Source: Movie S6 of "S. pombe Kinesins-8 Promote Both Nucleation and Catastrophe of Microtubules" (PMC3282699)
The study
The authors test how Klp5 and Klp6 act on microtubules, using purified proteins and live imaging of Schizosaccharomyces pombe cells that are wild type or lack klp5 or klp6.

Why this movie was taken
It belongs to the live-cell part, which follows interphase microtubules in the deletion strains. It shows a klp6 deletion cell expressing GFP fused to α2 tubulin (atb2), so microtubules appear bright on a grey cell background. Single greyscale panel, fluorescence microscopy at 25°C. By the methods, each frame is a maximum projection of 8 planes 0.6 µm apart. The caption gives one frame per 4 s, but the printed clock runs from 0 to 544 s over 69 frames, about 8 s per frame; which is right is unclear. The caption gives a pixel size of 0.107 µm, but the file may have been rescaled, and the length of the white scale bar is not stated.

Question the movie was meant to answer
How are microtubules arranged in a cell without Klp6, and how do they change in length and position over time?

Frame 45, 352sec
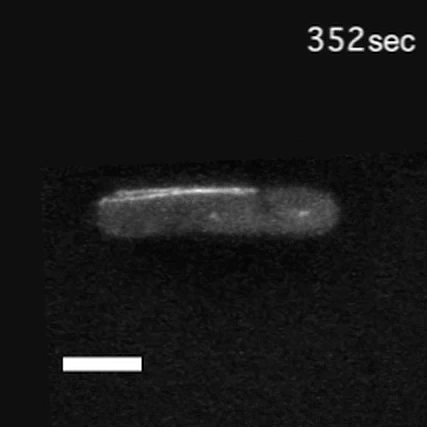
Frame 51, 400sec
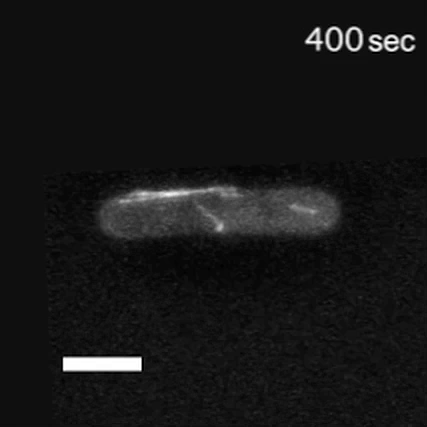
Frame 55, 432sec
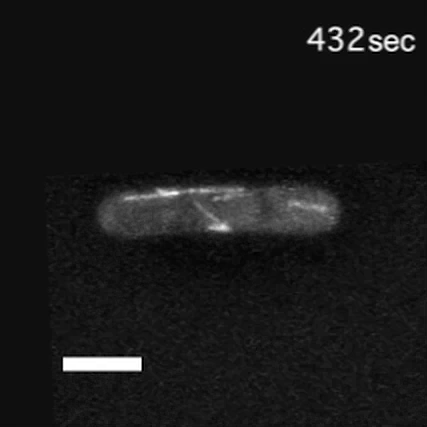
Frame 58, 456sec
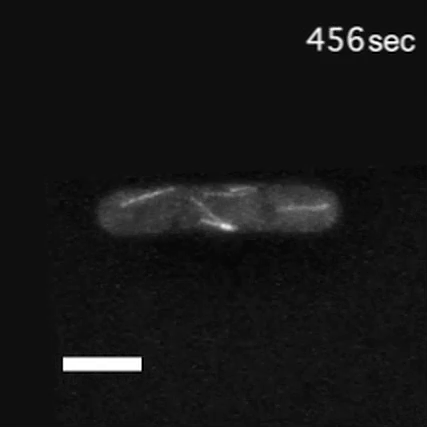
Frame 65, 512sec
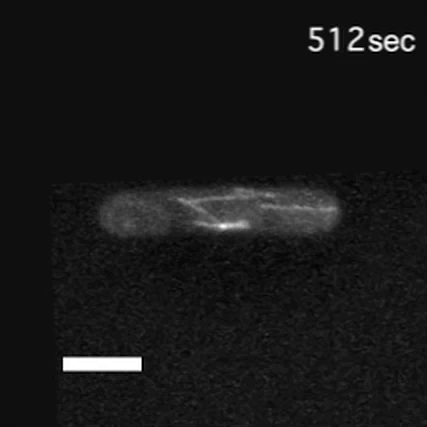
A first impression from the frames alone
Last filament shrinks only from its inner end while its tip-facing end stays still: reversed polarity or minus-end loss. Seen: after second-tip contact is lost by 400 s, the tip-facing end stays about a tenth of the cell length from that tip until roughly 464 s, neither growing nor shrinking much. Meanwhile the inner end retreats at the pace of the earlier plus-end collapses, and the filament is almost gone by 496 s. Known: fission yeast interphase plus ends normally face the tips, and minus ends rarely depolymerise quickly. Inference: either this filament's plus end faced mid-cell and its minus end lay near the second tip, or bending at the tip broke the old plus-end part off and the remainder then lost its inner minus-end protection. The first reading would mean that pushing at one tip had carried a minus end almost to the other. Neither case fits the simple picture of plus ends out and protected minus ends in.

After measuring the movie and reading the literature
A microtubule shrinks across nearly the whole cell
In one yeast cell lacking the motor Klp6, microtubules let go of one cell tip and shrank almost all the way to the other tip, where the last filament's far end stayed nearly still; the paper's own movie caption already reports this.

No end marker was imaged, so polarity here is inferred, and everything below is one event in one klp6-deletion cell unless stated.

The first reader saw a filament near the left tip lose length only from its inner end. That is correct. In frames 51-59 its tip-facing end stays at 118-124 px, about 20 px from the cell edge, while the inner end retreats until nothing is detected at frame 63. The end is still only along the cell axis: from frame 57 the remnant pivots, so it is not anchored.

Earlier frames explain the odd polarity. The inner end continues a front that left the right tip at frame 37. Because my guided tracker was partly circular, I timed the signal loss column by column: -7.9 px per frame, r=-0.996 over 49 columns. The left part arrives 2-4 frames later than the right part predicts, and the middle is hidden by new microtubules, so a relay between two parallel microtubules is possible. Either way the simplest reading is plus ends shrinking toward minus ends that lie near the opposite tip.

How the minus ends got there is unproven. In frames 13-36 labelling speckles drift left, and in frames 38-47 they drift right. The upper filament's left end follows both movements, as pushing and recoil predict. The last filament's left end does not: it moves left in frames 21-29 but stays at the tip in frames 38-48 while the speckles move right. The reader's idea of pushing is therefore open for this filament. My shuffled control was not a valid null.

Breakage also remains possible as a secondary event. A gap opens near the left tip in frames 45-50 and the outer piece vanishes. That may have set where the still end lies, or the piece may have been a separate short microtubule. It came after the inner retreat began, so it did not cause it. The neighbouring upper filament's left end moved inward, so tip-facing ends in this bundle were not all static.

A like collapse appears in 1 of 3 klp5-deletion cells, 0 of 1 cell in the other klp6 movie and 0 of 3 wild-type cells by eye. Movie lengths differ, so no strain comparison is possible.

The source paper already reports the event in the Movie S6 caption and Results, with the same unipolar reading. Figures 7 and 8 do not plot it. The finding is real, mostly explained, and in print.

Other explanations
1. Breakage at the left tip followed by loss of an inner minus end. For: the gap in frames 45-50 and the vanished outer piece. Against: inner retreat began at frame 37, before the gap, and is nearly continuous with it. 0.08 as the cause of inner shrinkage. That a break, or a short separate tip microtubule, set the still end's position: likely; the two cannot be told apart.
2. Relay between two right-pointing microtubules in the bundle. For: two filaments, the upper gone by frame 56-57, and the 2-4 frame delay. Against: the final single filament still shrinks only from inside. 0.3 as a contributor; polarity unchanged.
3. Static end supplied by a dimmer second microtubule. Against: from frame 57 one object remains on the left, then pivots and vanishes. 0.05.
4. Drift, focus, display scaling or repeated frames. Against: cell edges stable to about +/-3 px and cytoplasm level steady. 0.03.

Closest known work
Nearest: PMC3282699 (source, opened): same event, same movie, same polarity reading. Left over: lattice drift and its reversal at catastrophe, the gap near the left tip, and one like event in klp5 deletion.
PMC2996303 (opened by keyword): describes normal arrays (anti-parallel overlap of minus ends in mid-cell, plus ends cycling at the tips) and Klp2 sliding; 72% of bundled wild-type segments of known polarity are anti-parallel, the rest parallel. No klp6 deletion.
PMC6216294 (opened by keyword): Klp5/Klp6/Mcp1 promote catastrophe at cell ends; no far-end collapse in the passages read.
Reference 57 (klp2 deletion) was not found by search and not read.

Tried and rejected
First front tracker (-3.95 px/frame, r=-0.877 over frames 38-60) followed new right-hand microtubules and was discarded. The guided tracker is partly circular, so the column-by-column test now carries the claim. The shuffled speckle control keeps the mean lag and is uninformative. The double-filament threshold was contaminated near x=199, so only the column profiles were used. Crops of Movie S5 in checks were incomplete; redone in a check. My earlier statement that the last filament's left end drifted with the lattice holds only before catastrophe, and not as a close match in speed.

